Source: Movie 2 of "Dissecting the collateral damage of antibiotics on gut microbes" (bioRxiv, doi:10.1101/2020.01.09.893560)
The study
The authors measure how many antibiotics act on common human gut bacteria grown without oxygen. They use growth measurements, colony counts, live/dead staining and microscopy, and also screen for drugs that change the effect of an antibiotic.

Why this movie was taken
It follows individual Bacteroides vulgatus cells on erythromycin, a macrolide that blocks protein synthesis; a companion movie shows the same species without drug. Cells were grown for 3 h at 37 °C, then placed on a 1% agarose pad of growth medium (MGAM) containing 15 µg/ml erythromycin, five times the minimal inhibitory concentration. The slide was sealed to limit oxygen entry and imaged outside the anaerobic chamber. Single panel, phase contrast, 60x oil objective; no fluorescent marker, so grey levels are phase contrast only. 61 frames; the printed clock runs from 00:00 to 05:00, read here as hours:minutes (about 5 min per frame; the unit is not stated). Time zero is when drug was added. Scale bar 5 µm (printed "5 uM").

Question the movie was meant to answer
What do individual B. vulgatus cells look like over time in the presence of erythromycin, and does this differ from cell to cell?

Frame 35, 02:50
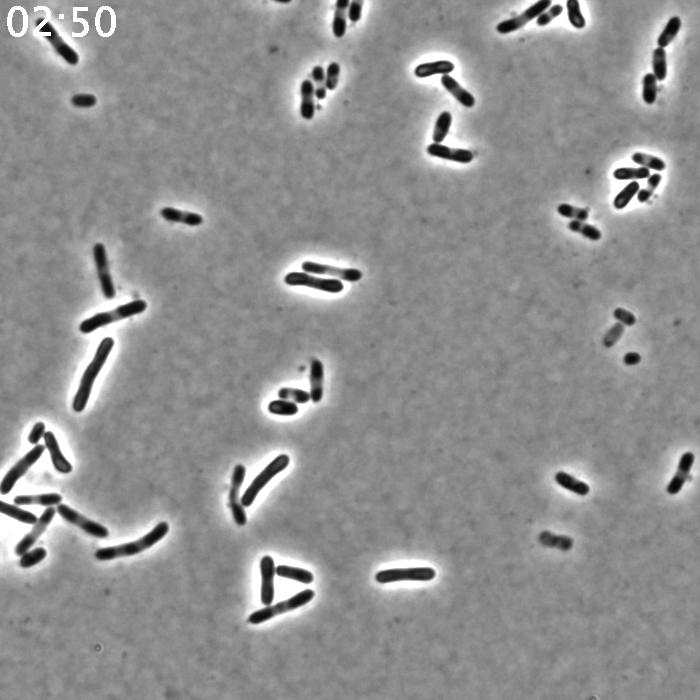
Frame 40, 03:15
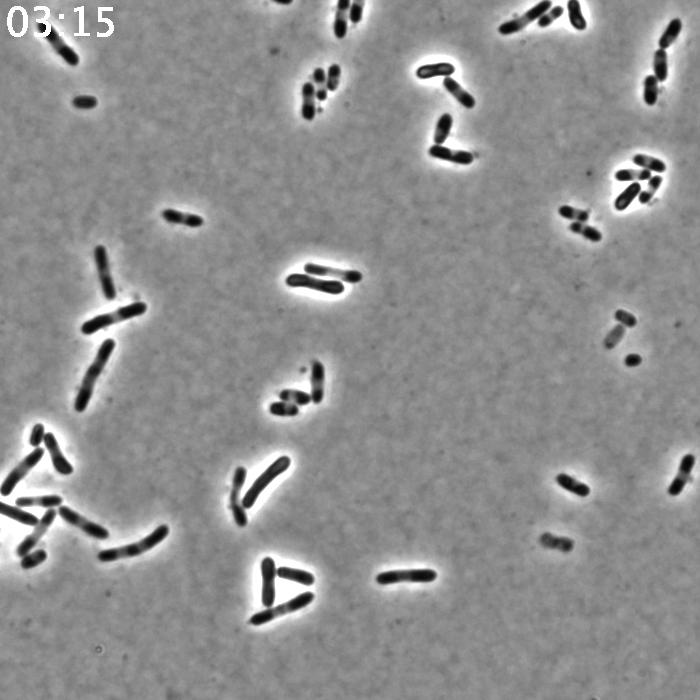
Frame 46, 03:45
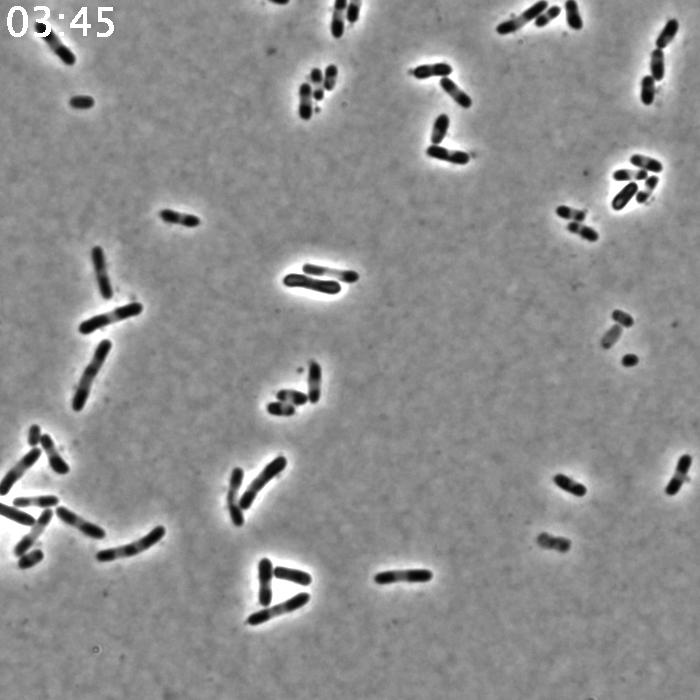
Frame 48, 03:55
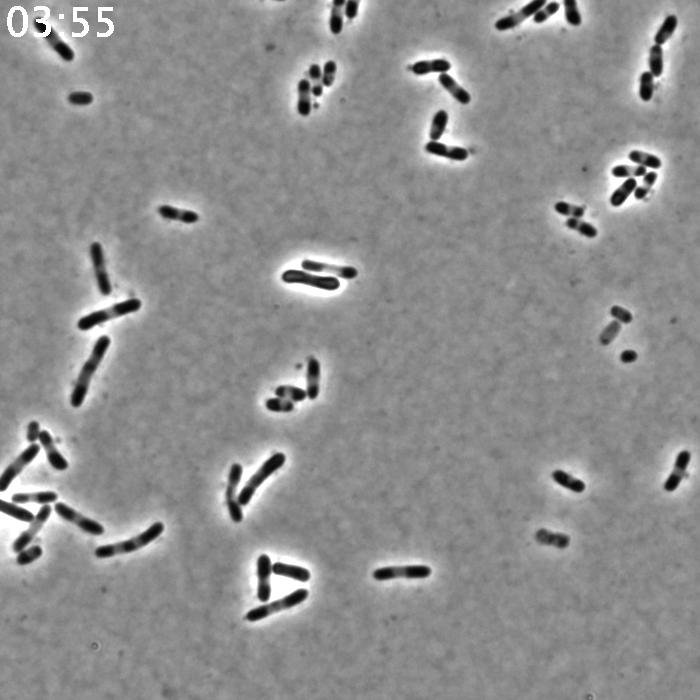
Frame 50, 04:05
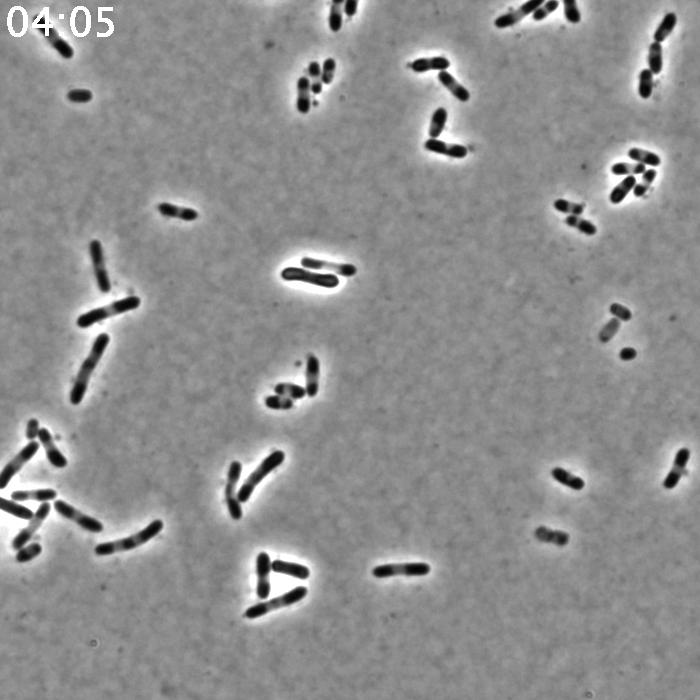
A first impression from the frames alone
Failed cells hold sharply segmented cytoplasm for hours without remixing. Seen: dark segments and pale zones persist to 05:00 inside nearly unchanged outlines. The curved rod and the lowest column rod form several segments, while many shorter rods form two. Established: freely diffusing cytoplasm would even out in seconds. Inference: the contents must be gelled, bounded by retracted inner membrane, or condensed on nucleoids. Segment number may follow cell length or nucleoid number, a pattern the background does not explain.

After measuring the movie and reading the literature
Erythromycin-killed gut bacteria stay banded for hours
In 30 of 30 selected erythromycin-treated rods from two gut species, the contents separated abruptly into two or three dark blocks with gaps that were still there when filming ended, an event the paper already shows as cytoplasmic shrinkage; one further rod lost its main gap, and what holds the blocks apart was not tested.

What cannot be tested comes first: these are phase-contrast movies, so membrane, DNA and mobility were not measured, and no mechanism is shown here.

The banding itself is real. In drift-corrected kymographs, rods switch from a faintly mottled interior to dark blocks separated by pale gaps, with a median 62% of the change in one five-minute interval. Neighbours switch at different times, which rules out focus and display changes. In 30 selected rods, 22 here and 8 in the B. uniformis drug movie, 30 of 30 were still segmented at the end. Gaps moved at most 0.20 um and contrast rose in 29 of 30. Follow-up ranged from 4 to 53 frames, so "hours" holds for the earlier-failing rods only. Four of 30 changed segment count after failure; in the diagonal rod and the lower triangle rod faint sub-bands within one wide gap account for it.

Because I had picked banded cells, I then counted all 53 traces. Six were ghosts at the start. Of the other 47, 35 ended banded, 3 faintly and 9 not, a set that includes part-rods and some already dead cells. One of them, a Movie 4 rod, truly lost its main gap, over about 15 minutes after more than two stable hours. So "without remixing" holds for nearly all traced rods but not all.

Segment number tracks length only weakly. Three segments occurred in 3 of 5 rods of at least 5.3 um and in none of 25 shorter ones; 27 of 30 simply have two. In Movie 4 alone the trend is not significant. Nucleoid number is untested.

Untreated Movies 1 and 3 show no stepwise banding by eye, but they end before three hours and crowd early, and dividing pairs also give bright notches.

The likeliest reason for persistence, by analogy, is inner membrane pulled back after leakage and loss of turgor. Wong et al. showed this with labels in E. coli under other antibiotics, and the source paper finds nearly all treated B. vulgatus PI-positive at five hours. Membrane-enclosed blocks would stay apart without gelling. Gelling remains open: a single refilling cell speaks only for itself.

The source paper calls the event "cytoplasmic shrinkage", and Fig. 2e appears to show the very column rods of this movie, banded early and late. Extended Data 6-8 add nothing on banding. What remains unreported is the measurements. An inner-membrane label with a DNA stain through the switch would decide whether gaps lie at division sites, between nucleoids, or wherever membrane detaches.

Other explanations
1. Gelled or aggregated cytoplasm, about 15% as the main cause. For: gaps stay within 0.20 um for up to 53 frames; Wong et al. measured stiffer phase-dark regions. Against: one rod's gap filled over about 15 min (n = 1); Fig. 2e shows banded cells later uniformly pale. One cell cannot exclude gelling in the rest.
2. Contents condensed on nucleoids, about 10%. For: three segments only in long rods (3 of 5); single gap near mid-cell (median offset 0.06 of length, n = 27). Against: 27 of 30 have two segments from 2.2 to 5.6 um. No DNA image; PI in Fig. 2c is too coarse.
3. Hidden septa, about 4%. For: some rods have a mid-cell notch. Against: gaps are broad, and gaps can change number (4 of 30).
4. Focus or display artefact, under 1%. Against: asynchronous switching of neighbours.

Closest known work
Nearest, opened in passages: PMC8055701, Wong et al., Nat Commun 2021. Same: discrete phase-light regions between darkening phase-dark regions, appearing over about 1 min after tens of minutes to hours of drug; inner membrane retracted, periplasm enlarged; irreversible death; also under anaerobic conditions. Differs: E. coli and B. subtilis, aminoglycosides and fluoroquinolones; word searches for erythromycin and macrolide returned no passages. Left as new beyond it and the source paper: only the measurements, namely gap stability, two segments in 27 of 30, three in 3 of 5 long rods, and one refilling cell.
Abstract only, not opened: PMC4488752 (translation inhibitor compacts E. coli nucleoids), PMC13420454 (peptides permeabilize inner membrane and reorganize ribosomes and DNA).

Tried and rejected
Pre-failure mottling as a template for the gaps: mixed (18 of 30 correlations negative, median -0.14), no claim. First automatic step finder chose movie-edge frames for ghosts and moving neighbours. Image-wide scan for refilled gaps gave dozens of hits from moving cells and image edges (12 in Movie 2, over 40 in Movie 4); it marked the known refill site but does not discriminate, so the number of further refills outside the traces is unknown. Low-threshold band test fails as a control. PI location within bands not resolvable.

